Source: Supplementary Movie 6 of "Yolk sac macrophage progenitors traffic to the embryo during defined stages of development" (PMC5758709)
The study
The authors use intravital microscopy and genetic fate mapping in mouse embryos to study macrophage progenitors that arise in the yolk sac, asking by what route and at what stages they reach embryonic tissues.

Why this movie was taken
Most of the paper's movies film the yolk sac; this one films the head region of the embryo itself, at embryonic day 10.5, in Cx3cr1-GFP/+ knock-in mice. Green is GFP reporting CX3CR1 expression, which at this age marks pre-macrophages and macrophages. Single panel, intravital epifluorescence, so out-of-focus cells look blurred; tissue also gives diffuse background. No separate vessel marker is described for this movie. The legend of the figure made from it gives blood flow as top to bottom. An arrowhead, when present, marks a cell the authors want followed. The printed clock runs from 0 to 22 s over 141 frames. Scale bar 100 µm.

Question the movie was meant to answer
How do individual GFP-positive cells in the embryonic head behave over these seconds: which move, which stay in place, and does any cell's behaviour change?

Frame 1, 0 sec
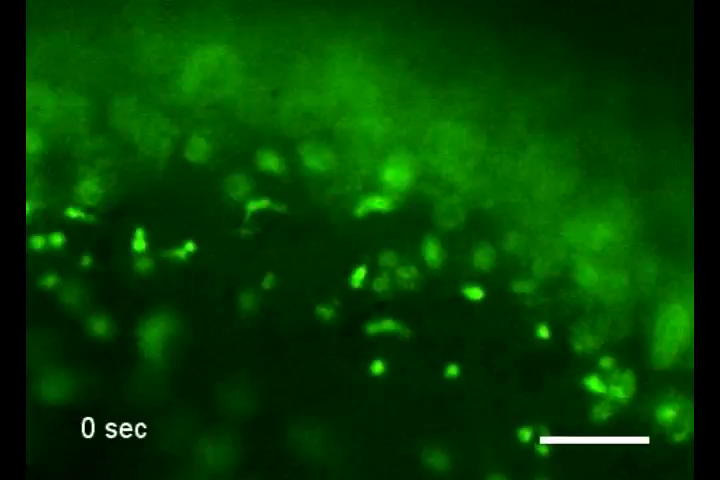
The embryonic head at E10.5 is being colonised by macrophages, and this frame catches CX3CR1-expressing cells in more than one state. Work in mouse shows that progenitors in the yolk sac mature into pre-macrophages, some of which enter the blood once circulation connects yolk sac and embryo. In the head they would have to slow, hold onto endothelium and cross it, then spread in the tissue as macrophages, including the future microglia of the brain. GFP reports CX3CR1 expression in both pre-macrophages and macrophages, so it cannot by itself separate circulating from resident cells.

Dozens of GFP-positive cells are already present. Several in focus are compact and rounded, roughly 15 µm across, a shape that suits a cell in blood or one freshly arrested. Others are drawn out to about 40 µm, some curved or with thin extensions, probably because they are crawling, flattened along a vessel wall or settled in tissue. Paler, blurred cells probably lie at other depths, and some cells sit in clusters.

Shape alone does not prove location, because the vessels are unmarked, and one frame cannot show who is moving. Over 22 seconds, blood-borne cells should shift far with flow, while crawling or resident macrophages should barely move. A cell changing from one behaviour to the other would be most informative.

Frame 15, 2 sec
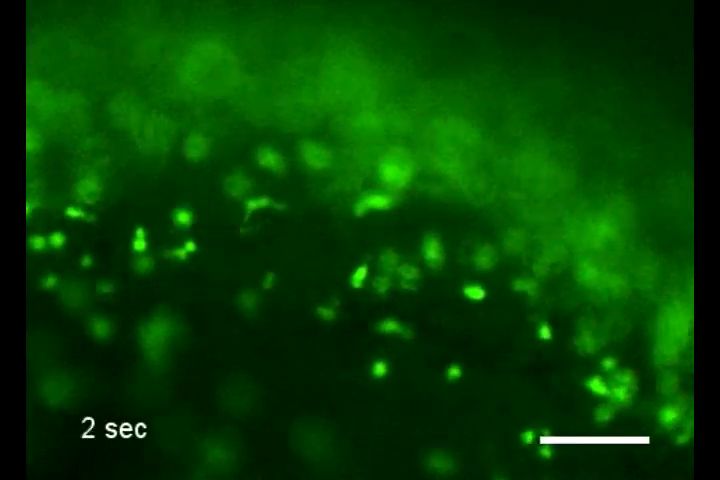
Blood is carrying some CX3CR1-expressing cells through the head while most hold their place. One rounded cell starts out of focus beyond the bright elongated cell, passes just beneath it and beneath the cell with thin processes, and ends beside the small branched cell. That is roughly 240 µm in about 2.4 seconds, about 100 µm/s and far too fast for crawling. Its pace is uneven, with steps between roughly 30 and 50 µm and no single fast phase, which could reflect heartbeat or changing depth. A fainter cell takes a separate path below it, in the same direction and at similar speed, so both are probably in perfused vessels. Their sideways course does not match the legend's top-to-bottom flow, perhaps because the figure was oriented differently.

Neither cell stops, even when passing close to stationary ones. Those barely shift, fitting firm adhesion or residence in tissue. The lower curved cell now looks shorter; part of its earlier 40 µm length was probably the fainter cell passing over it.

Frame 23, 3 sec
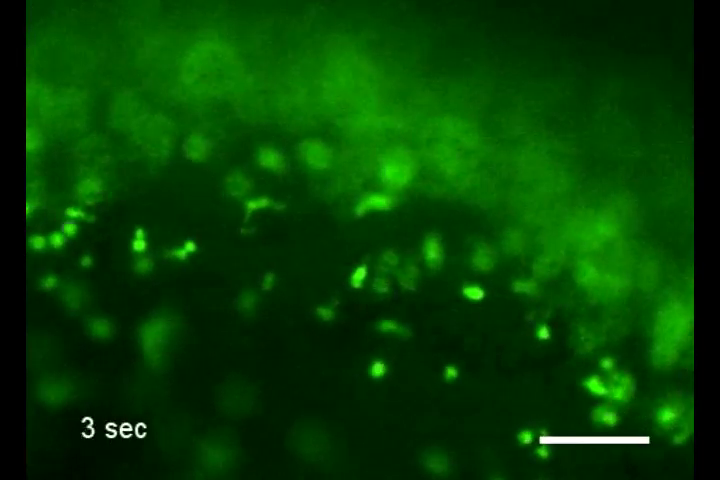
Blood flow keeps carrying the rounded CX3CR1-expressing cell past anchored neighbours, with no sign of arrest. It leaves the small branched cell, arcs around the stacked pair, and ends between a short elongated cell and two round ones. That is about 100 µm in just over a second, close to its earlier speed. It now lies in line with these stationary cells, but its last displacement was among its largest. The alignment therefore shows proximity, not capture; later frames must show whether it holds on.

The curved route is probably a bend in a vessel. The fainter cell travels the same way and is lost over a blurred cell. A third rounded cell appears beside the dense cluster and then overlaps the cluster's lower member, probably another blood-borne arrival passing through.

These cells advance in steps together, which could reflect pulsatile flow or repeated images, so the earlier heartbeat suggestion remains uncertain. The elongated and clustered cells essentially hold their positions, consistent with adhesion or tissue residence.

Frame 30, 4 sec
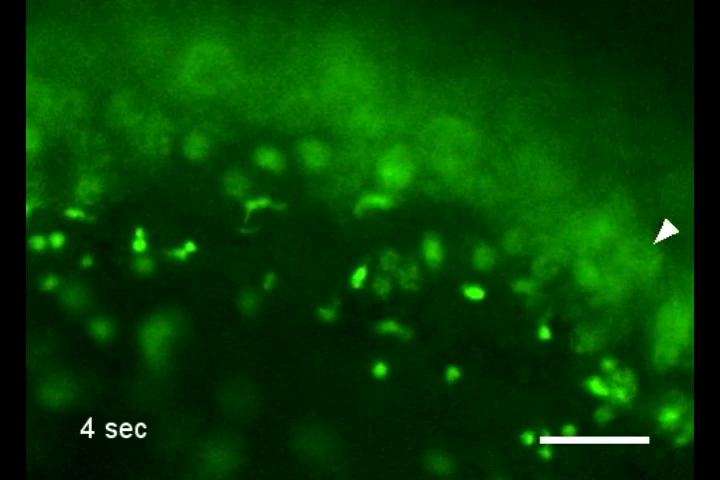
Blood-borne CX3CR1-expressing cells are still passing anchored neighbours, and proximity has not become capture. The rounded cell that lined up beside the short elongated cell and two round ones takes a small step toward the nearer round cell, then is no longer separable. It probably flowed on or left focus, although brief overlap with that neighbour cannot be excluded.

The third rounded cell separates from the dense cluster, leaving the paler lower member in place, and travels roughly 40 µm toward the small pair below. That confirms it was in transit. Its steps shorten from about 22 to 14 to 7 µm, perhaps from slower local flow, the cardiac cycle or contact with endothelium. It is still advancing, so this is not yet arrest.

An arrowhead now marks the hazy tissue above the cluster, where another cell is arriving. It is far out of focus, a faint, broad brightening that descends about 95 µm in roughly 0.8 seconds and tightens as it comes. At about 120 µm/s it is probably in the bloodstream, and its downward course fits the legend's flow direction. The elongated and clustered cells hold their places.

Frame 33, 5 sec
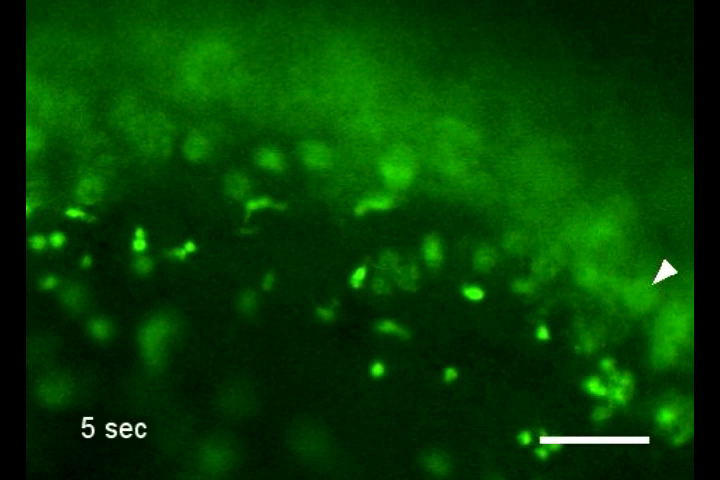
Blood flow is probably carrying the cell marked by the arrowhead through the head, out of focus and so at a different depth from the sharp cells. The faint brightening becomes a more distinct rounded blur, and it has moved about 40 µm toward the dense cluster in a single image update. The arrowhead follows it. Updates come about every 0.4 seconds, so this CX3CR1-expressing cell travels near 100 µm/s, far too fast for crawling. Its top-to-bottom course still fits the legend's flow direction, so the earlier sideways routes may be differently oriented vessels rather than a rotated view.

The third rounded cell moves on about 20 µm to the lower member of the small pair, partly hidden by the scale bar. Its shortening steps did not end in arrest, so slowing alone does not predict capture.

Movement again comes as one abrupt update, so pauses between updates say nothing about the heartbeat. The clustered and elongated cells stay put apart from a slight shift, as adherent or resident cells would. No switch in behaviour is visible yet.

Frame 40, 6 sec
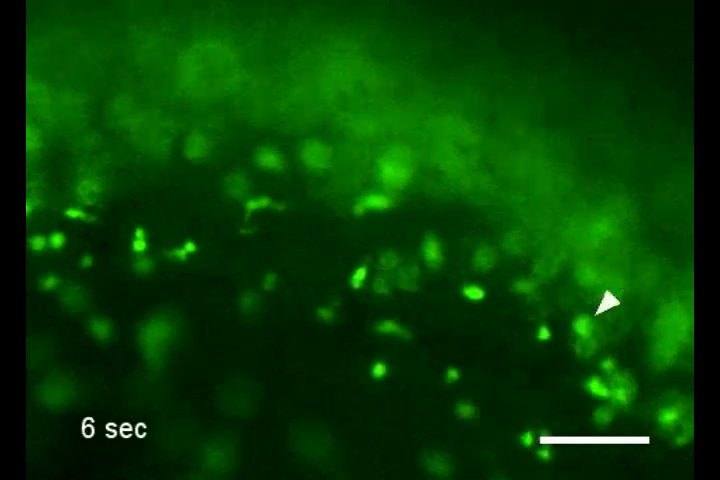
The marked CX3CR1-expressing cell is slowing as it comes into focus, the first hint that a blood-borne cell may be engaging the vessel wall. It travels about 60 µm toward the mottled pale cell above the dense cluster and ends just above it, in successive steps of roughly 25, 20 and 13 µm, so its speed falls from about 60 to 30 µm/s. Its blur tightens from about 25 to 15 µm across, more likely a change of depth than a rise in CX3CR1 expression. Contact with endothelium could brake it, but slower local flow, or motion partly along the depth axis, would also shorten the steps. It is still advancing, so this is not yet arrest.

Its course is now more sideways than downward, so it fits the legend's flow direction less well than before.

The third rounded cell probably flowed over the small pair: one member brightens briefly, then a separate round cell emerges beyond it and moves on by about 20 µm, blurring. It had lengthened its steps to 30–40 µm on the way, so slowing and overlap there evidently did not hold it. The other cells stay anchored.

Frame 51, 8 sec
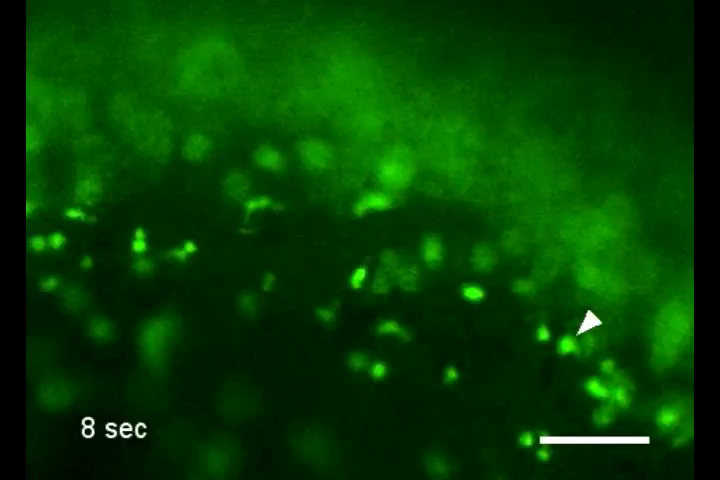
The marked CX3CR1-expressing cell now creeps along in short steps, as a cell rolling on or intermittently gripping endothelium would. It covers only about 25 µm, in steps of roughly 3–8 µm, or about 15 µm/s against 100 µm/s when it arrived. That is still too fast for crawling, and it is still advancing, so it has not arrested. Its outline hardly sharpens further, so movement along the depth axis probably explains little of this slowness. It passes the mottled pale cell, bends downward and ends in focus beside a small, stationary round cell, without visibly stopping there.

Over the same interval, the third rounded cell travels about 110 µm, near 70 µm/s, brushing past an anchored round cell and going on beyond it. Since one cell speeds along while the other slows, a pause in the heartbeat affecting the whole head is an unlikely cause. Adhesion to the wall, probably through selectins or integrins, would explain the braking, but a slower or narrower local vessel could too. The stationary cells hold their places.

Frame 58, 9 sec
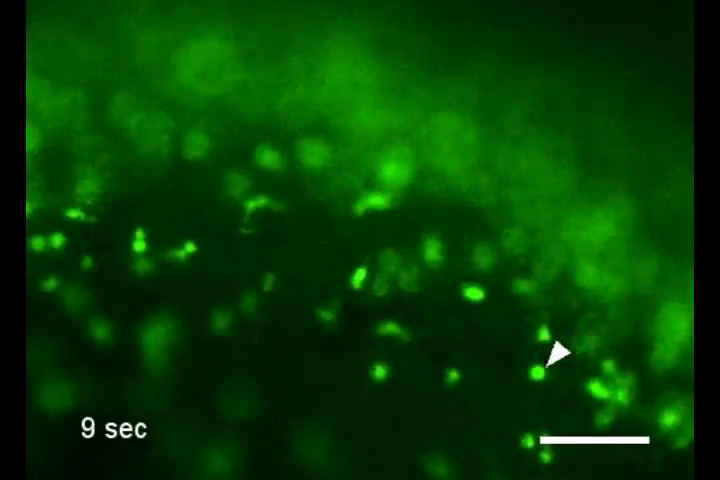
The marked CX3CR1-expressing cell is picking up speed again, so its earlier creeping was not a steady slide into arrest. It leaves the small stationary round cell and travels about 45 µm in a little over a second, first downward, then sideways, in successive steps of about 10, 15 and 20 µm. It ends as a compact, sharply focused sphere, still moving. A brief grip on endothelium that let go would fit, but so would a cell carried from a slow stretch of vessel into faster flow. Its round form gives no sign of spreading.

The third rounded cell also moves faster, covering about 130 µm in the same time, and goes out of focus. It closely retraces the route the fainter cell took at about 0–1 seconds, which strengthens the case that this is one perfused vessel. Because both cells speed up together, a shared rise in flow is possible, which makes my dismissal of a heartbeat effect too firm. The marked cell remains about three times slower, so local drag or slower flow still matters. The anchored cells hold their places.

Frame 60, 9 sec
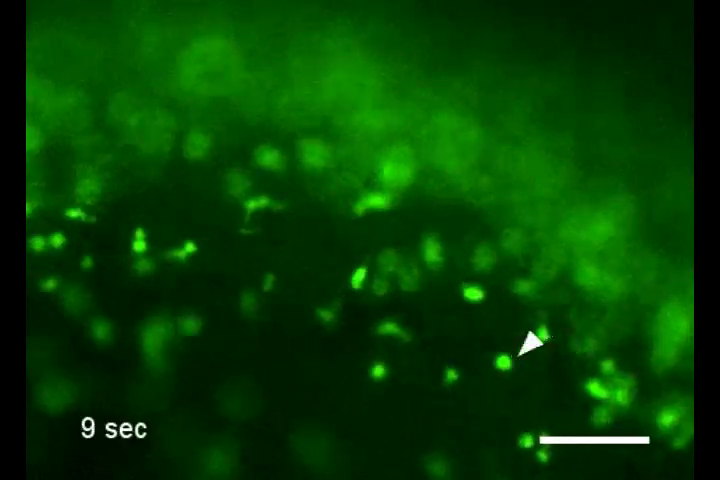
The marked CX3CR1-expressing cell has regained the pace of the other travelling cells, so whatever slowed it earlier no longer holds it. It moves about 33 µm in one image update, near 80 µm/s and larger than its preceding steps of 10, 15 and 20 µm. It leaves the small stationary round cell behind and heads toward another anchored round cell, still about 45 µm away, staying spherical and in focus with no sign of spreading.

The blurred third rounded cell moves a similar distance, so the threefold speed difference I noted, and the case for continuing drag on the marked cell, have gone. Release from a brief endothelial grip would explain this, but so would leaving a slow stretch of vessel. This speed alone does not prove free flow, because leukocytes in inflamed adult venules can roll at 55–64 µm/s (PMC3603207). The marked cell's path now tilts slightly against the legend's top-to-bottom flow, probably along a curved vessel. Anchored cells stay put.

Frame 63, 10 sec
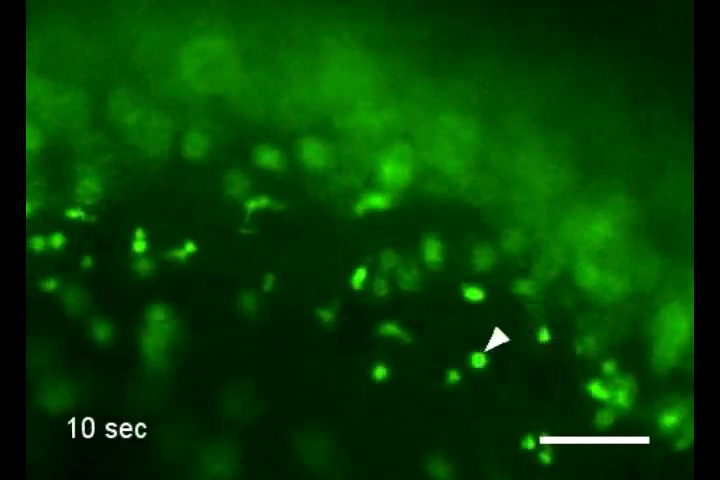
Blood flow is still carrying the marked CX3CR1-expressing cell, which now draws near an anchored round neighbour without touching it. It advances about 23 µm, less than its preceding 33 µm step, leaving about 25–30 µm between the two cell centres. It remains a sharp sphere with no flattening or extensions, so nothing yet shows firm adhesion.

The cell holds one position and then jumps, along with the other moving cell, in a single image update. That pause is therefore not an arrest. With updates about 0.4 seconds apart, this step corresponds to nearly 60 µm/s, still a travelling pace and far above its earlier creeping.

The blurred third cell shifts by about 33 µm and merges with a larger out-of-focus cell, probably passing at another depth. Such broadly similar movement gives little sign that adhesion is slowing the marked cell specifically. The anchored cells shift only slightly.

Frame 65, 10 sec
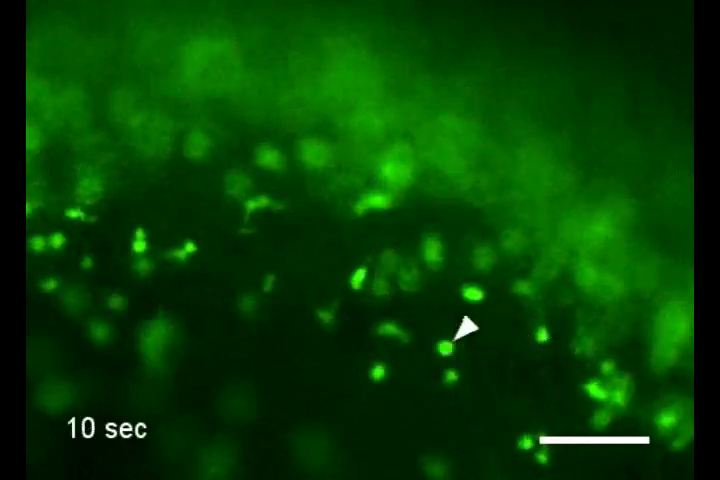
Blood flow carries the marked CX3CR1-expressing cell past its anchored neighbour, so their approach did not become capture. It advances about 30 µm in one image update, slightly more than its last step, and now lies just beyond the neighbour. Their centres remain about 25 µm apart, and a straight path between the two positions would have left a gap of several µm between the cells. Flow past a cell fixed in adjacent tissue, or on another part of the wall, would explain this. The marked cell remains a compact sphere without spreading or extensions, and its course still tilts upward.

The third rounded cell probably reappears beyond the large out-of-focus cell, which looks shorter again, supporting passage at another depth rather than joining it. That shift is about 40 µm, so both cells remain in transit at broadly similar speeds. The anchored cells, including the dense cluster, shift only a few µm, probably as the tissue moves slightly.

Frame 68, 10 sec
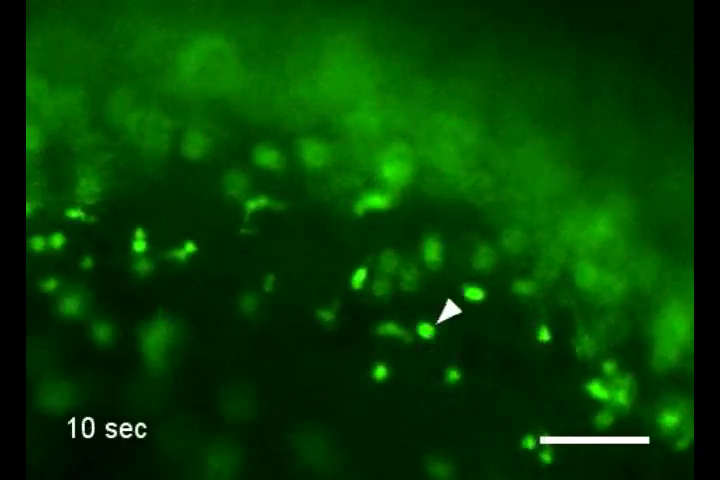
Blood flow carries the marked CX3CR1-expressing cell away from the round neighbour it had just passed, confirming that their closeness was not capture. It advances about 25 µm in one image update, close to its last two steps, and the gap between the two cell centres widens from about 25 to nearly 50 µm. Its path now climbs more steeply, probably along a curving vessel. The cell ends within about 10 µm of the near tip of the anchored curved cell, still a sharp sphere with no spreading or extensions, so this is a new approach and not yet contact.

The third rounded cell moves farther, about 40 µm, and seems to land over a paler blurred cell, which brightens as the rounded cell's former place empties. The marked cell is therefore somewhat slower, but different vessels could explain that without adhesion. The anchored cells shift together by only a couple of µm, as slight tissue movement would produce.

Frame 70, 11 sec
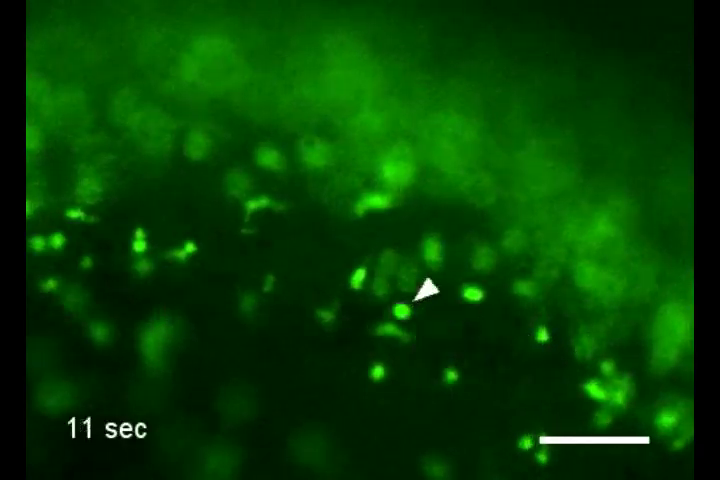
Blood flow is still carrying the marked CX3CR1-expressing cell, and its approach to the anchored curved cell has not become capture. In one image update it advances about 28 µm, matching its last few steps, and climbs past the curved cell's near tip to lie just above its body. A narrow dark gap still separates the two. The marked cell stays a sharp sphere with no flattening or extensions, and the curved cell keeps its shape and place, so nothing suggests that either grips the other. The marked cell's path continues to bend upward, probably along a curving vessel, and now leads toward the pale blurred cells and the short elongated cell beyond.

The paler cell that brightened when the third rounded cell seemed to land on it has dimmed again. This supports a passing overlap, although the rounded cell cannot be picked out farther on and may have left focus. The anchored cells again drift together by only about 2 µm.

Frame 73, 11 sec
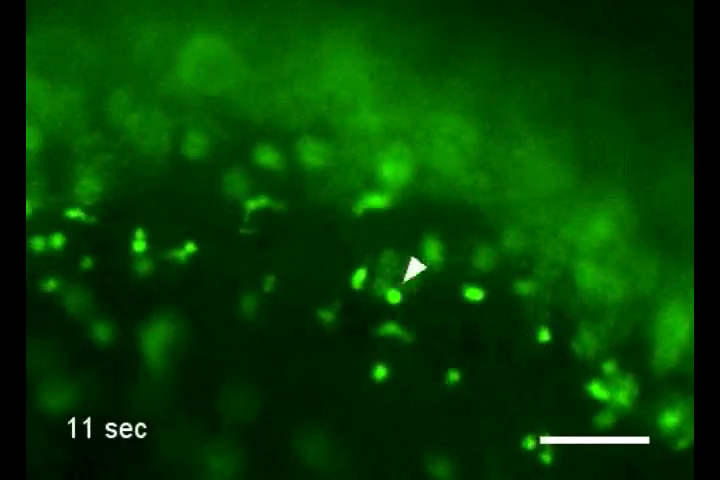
The marked CX3CR1-expressing cell is still moving with the blood but has taken a clearly shorter step, perhaps the start of a second slowdown. It advances about 15 µm in one image update, against roughly 28 µm in the previous one, or just under 40 µm/s. That is too fast for crawling, and one short step cannot establish braking.

The cell leaves the anchored curved cell behind, so that approach also ended without capture, and it reaches the lower edge of the pale blurred cells. It stays a sharp sphere with no spreading or extensions. Drag from brief endothelial contacts could shorten the step, but so could slower flow or a bend in the vessel; its focus does not change, so movement along the depth axis is less likely. The difference in focus suggests the pale cells lie at another depth, so overlap with them need not mean contact. The anchored cells shift by only about 2 µm.

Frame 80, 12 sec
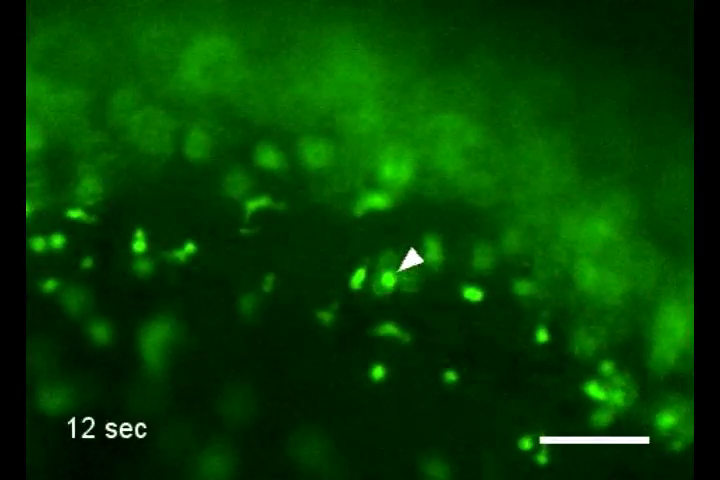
The marked CX3CR1-expressing cell has slowed again, so the single short step in the last interval was the start of a second braking. Over about a second it advances only about 15 µm, in successive moves of roughly 4, 3 and 8 µm, where single updates had recently carried it 25–30 µm. That pace resembles its earlier creeping and suits a cell rolling on endothelium or gripping it intermittently. The last step is the longest of the three, so it has not arrested and may be letting go again.

It now lies over the pale blurred cells, still round and without extensions, and about 25–30 µm from the anchored short elongated cell. The pale cells could share its vessel and obstruct it, but they are probably at another depth. Slower flow or movement along the depth axis could also explain the braking, and no clearly free-flowing cell is visible now to test this. The anchored cells drift by only about 2 µm.

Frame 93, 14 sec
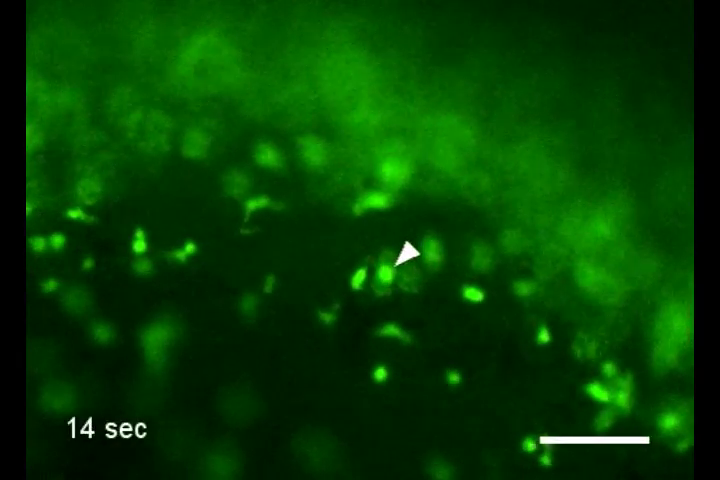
The marked CX3CR1-expressing cell has slowed to the edge of arrest, its strongest braking so far. It advances only about 6 µm in two seconds, and most of that comes early: its steps dwindle from about 3 µm to 1.5 µm and then to 1 µm or less, so by about 14 seconds it moves at 2 µm/s or slower. Its first creeping phase ran at about 15 µm/s. In adult venules and flow chambers, reported leukocyte rolling ranges from tens of µm/s (PMC3603207) down to 1–2 µm/s for slow rolling on selectin with an integrin ligand (PMC5098908), so slow rolling or repeated gripping of endothelium is now a stronger reading.

The anchored short elongated cell, about 25 µm away, barely moves, and the lower cells drift about 2 µm in roughly the opposite direction, so tissue motion does not explain the early advance. The marked cell looks slightly oval, perhaps from early flattening, but the pale cells behind it could blur its outline. With no clearly free-flowing cell visible, stalled local flow or an obstruction remains possible, and firm adhesion is not yet established.

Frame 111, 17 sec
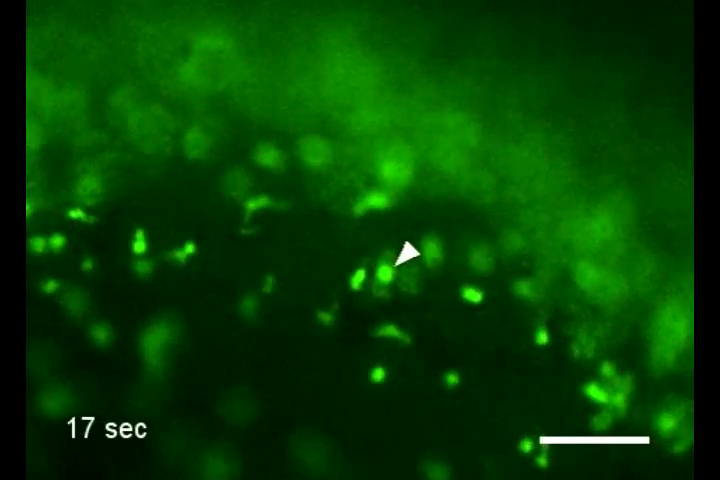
The marked CX3CR1-expressing cell has now stopped, completing the change from fast transit through slow creeping to arrest. Over nearly three seconds it shows a net shift of only about 1 µm, no more than anchored cells, and its distance from the short elongated cell stays near 25 µm. At the average pace of the previous two seconds it would have moved about 8 µm. Firm, probably integrin-mediated adhesion to endothelium is now the leading explanation. Still, no clearly free-flowing cell is visible to show that blood is moving past it, so stalled flow or lodging in a narrow vessel remains possible.

The cell looks rounder again and its focus is steady, so the slight oval I noted was probably not early flattening. It has arrested without visible spreading, and nothing indicates that it has begun crossing the vessel wall.

The lower anchored cells, including the dense cluster, rock back and forth by about 1.5 µm while those farther up the head hardly move. This local rhythm suggests that the tissue is still being pulsed, perhaps by the embryo's heartbeat or the mother's breathing. If it is the heart, a stop of the whole circulation is unlikely, but a local stall is not ruled out.

